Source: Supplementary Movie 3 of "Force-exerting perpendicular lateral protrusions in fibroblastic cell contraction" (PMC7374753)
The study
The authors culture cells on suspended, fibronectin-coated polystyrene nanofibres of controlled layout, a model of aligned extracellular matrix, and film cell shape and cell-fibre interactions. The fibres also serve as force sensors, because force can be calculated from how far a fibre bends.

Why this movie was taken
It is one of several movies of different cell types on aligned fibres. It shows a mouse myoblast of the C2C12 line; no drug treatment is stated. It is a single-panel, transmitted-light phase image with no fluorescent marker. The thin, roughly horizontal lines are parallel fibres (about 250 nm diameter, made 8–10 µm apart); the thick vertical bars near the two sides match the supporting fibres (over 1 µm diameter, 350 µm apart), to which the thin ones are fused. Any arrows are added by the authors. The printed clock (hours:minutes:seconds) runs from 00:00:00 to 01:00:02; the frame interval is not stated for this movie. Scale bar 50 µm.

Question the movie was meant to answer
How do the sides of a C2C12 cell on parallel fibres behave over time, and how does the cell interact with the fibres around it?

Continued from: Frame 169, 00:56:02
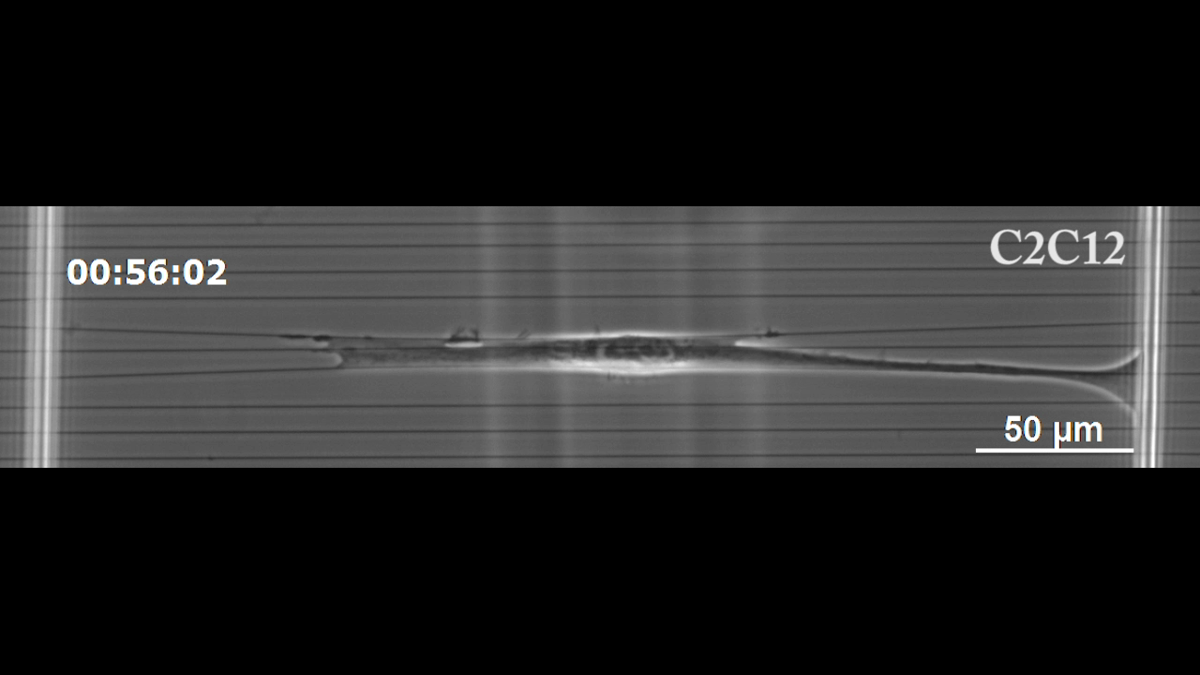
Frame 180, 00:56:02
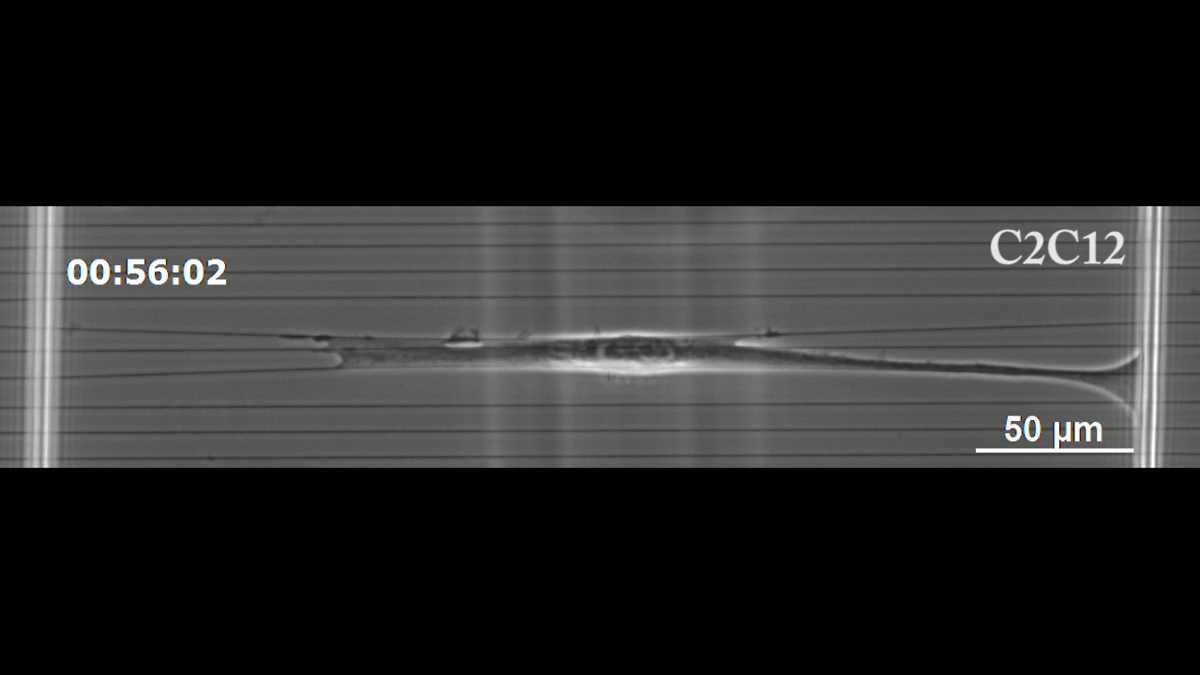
The myoblast does nothing new here: the clock still reads 00:56:02, and its leading process, bridges, spikes, fan and fibres are unchanged. This is one moment held on screen, so it says nothing about how fast the last opening will close.

The held view does show how the forked end now shares its load. It spans three fibres, and the outer two, the captured one and the far original one, each slope roughly 2–3 µm inward from the anchor, while the fibre between them runs nearly level. Contractile actomyosin linked to adhesions on both outer fibres would produce this, because opposing pulls largely cancel on the middle fibre. A nearly straight fibre inside the cell's grip therefore need not be unloaded. My earlier notes had the two original fibres converging, so side capture has probably rebalanced the middle one, although weaker adhesion there could also have let it straighten.

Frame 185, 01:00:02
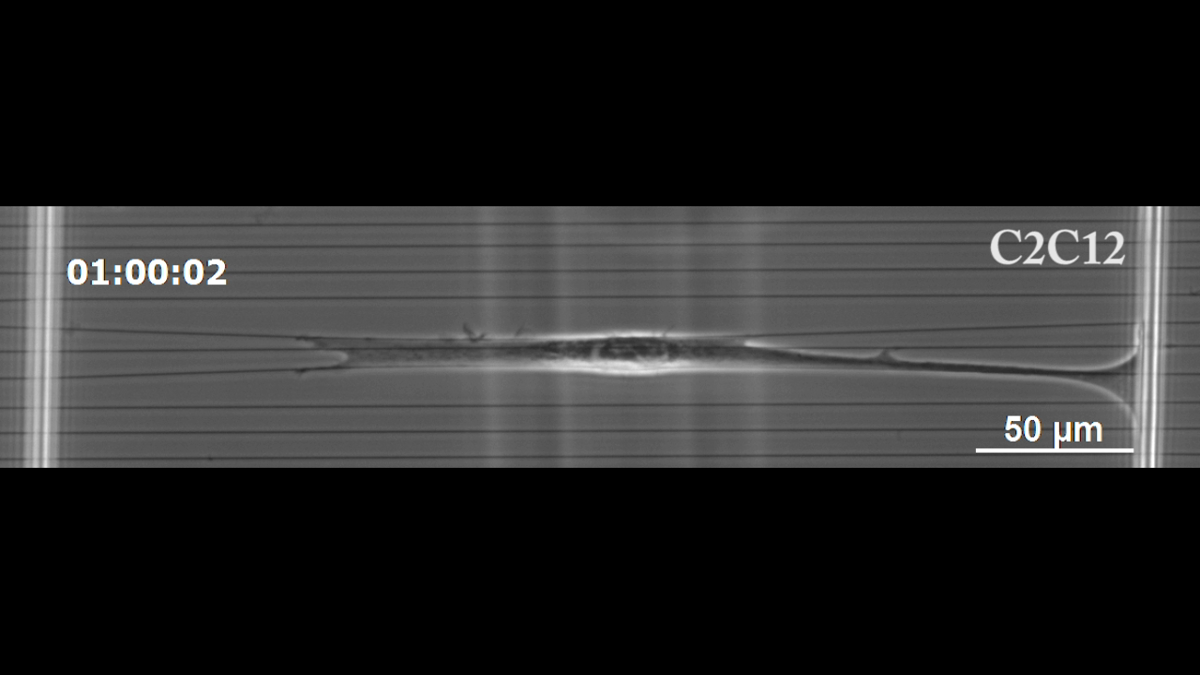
The myoblast has merged its two bridges into one sheet, so its side now adheres continuously along the captured fibre for about 140 µm. The last opening has closed, probably by branched actin filling it and new integrin adhesions securing the edge. A curled projection on the fibre there is probably excess membrane and actin. Toward the support fibre, zipping adds only 3–4 µm and the thin process ahead has gone.

The end has forked again: the front on the captured fibre has withdrawn about 6 µm while a dark process has extended roughly 12 µm along the far original fibre. My idea of a one-way transfer onto the captured fibre was therefore too simple. The outer fibres keep their inward slopes, so pull has levelled off as contact completes.

The fan has spread about 8 µm up the support fibre. A new peak on the arm, with concave edges, may be tethered to its flanking fibre, though no kink proves it. The opposite side's unattached spikes have vanished, again showing that contact favours persistence.

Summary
The myoblast is a tensed, polarised cell that explores sideways and keeps what finds a fibre. Integrin adhesions probably hold it to fibronectin, actin assembly pushes out protrusions, and actomyosin pulls on what is attached; none of these molecules is labelled.

From 00:00:00 to 00:32:01 it spanned a support fibre and two thin fibres, which converged steadily toward its forked end. Its tips advanced and withdrew, its fan spread about 10 µm along the support fibre, and its granules crept about 12 µm toward the fork. Short side spikes appeared from 00:08:02 and mostly vanished within four minutes. At 00:36:02 a strand from the cell body met a neighbouring fibre and had already drawn it in by about 0.3 µm. The fibre bowed about 2 µm by 00:40:01 and 3 µm by 00:44:02, showing a load-bearing attachment. The contact widened into a bridge about 28 µm long by 00:44:02 and 55 µm by 00:48:02. A second strand crossed the same fibre behind the fork at 00:40:01 and grew into a second, loaded bridge. The bridges merged by 01:00:02, giving about 140 µm of side contact. Meanwhile the arm toward the support fibre peeled from one flanking fibre and narrowed, and the forked end was remodelled across three fibres.

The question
The sides are active. They repeatedly extend small lateral protrusions, which are lost if they touch nothing (00:08:02–00:32:01). One that reaches a fibre can attach, bend it at once, broaden into a suspended sheet and zip along it (00:36:02–01:00:02), so the cell spreads sideways onto a third fibre.

The movie answers this clearly for behaviour, because the fibre's bending shows real mechanical engagement. It answers only partly for mechanism: actin, integrins and myosin are inferred, four-minute sampling hides how a strand becomes a sheet, and deflection has not been converted to force. Faster companion movies from the study show thin ruffles condensing into strands and a web filling between neighbouring strands, a plausible route here. It is also one cell with one captured fibre.

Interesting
1. The bridges zipped 12–18 µm per interval toward the fork, but only 3–5 µm toward the support fibre. Polarity may bias lateral spreading, but there were two loaded bridges on the fork side, and the peeled arm left a wider gap on the other. The asymmetry is clear, its cause uncertain. Test: image actin and Rac activity, and compare many captures on evenly spaced fibres.

2. The captured fibre's inward displacement rose by 0.5–2 µm per interval between 00:36:02 and 00:48:02, then by no more than about 0.3 µm while contact kept lengthening. Pull may be capped or redistributed; longer contact could also change the fibre's bending geometry. Sure of the slowing, not of its cause. Test: compute force from the full fibre shape, with labelled myosin and adhesions, then inhibit myosin.

3. The arm's flanking fibre sprang outward by about 1 µm in the same interval as the first side contact (00:32:01–00:36:02), so load was released in one place as it began in another. Capture may redirect tension or membrane, but the gap beside the arm had been opening since at least 00:24:02, so capture cannot have started the peeling. Test: cut a new bridge by laser and see whether the arm re-spreads.

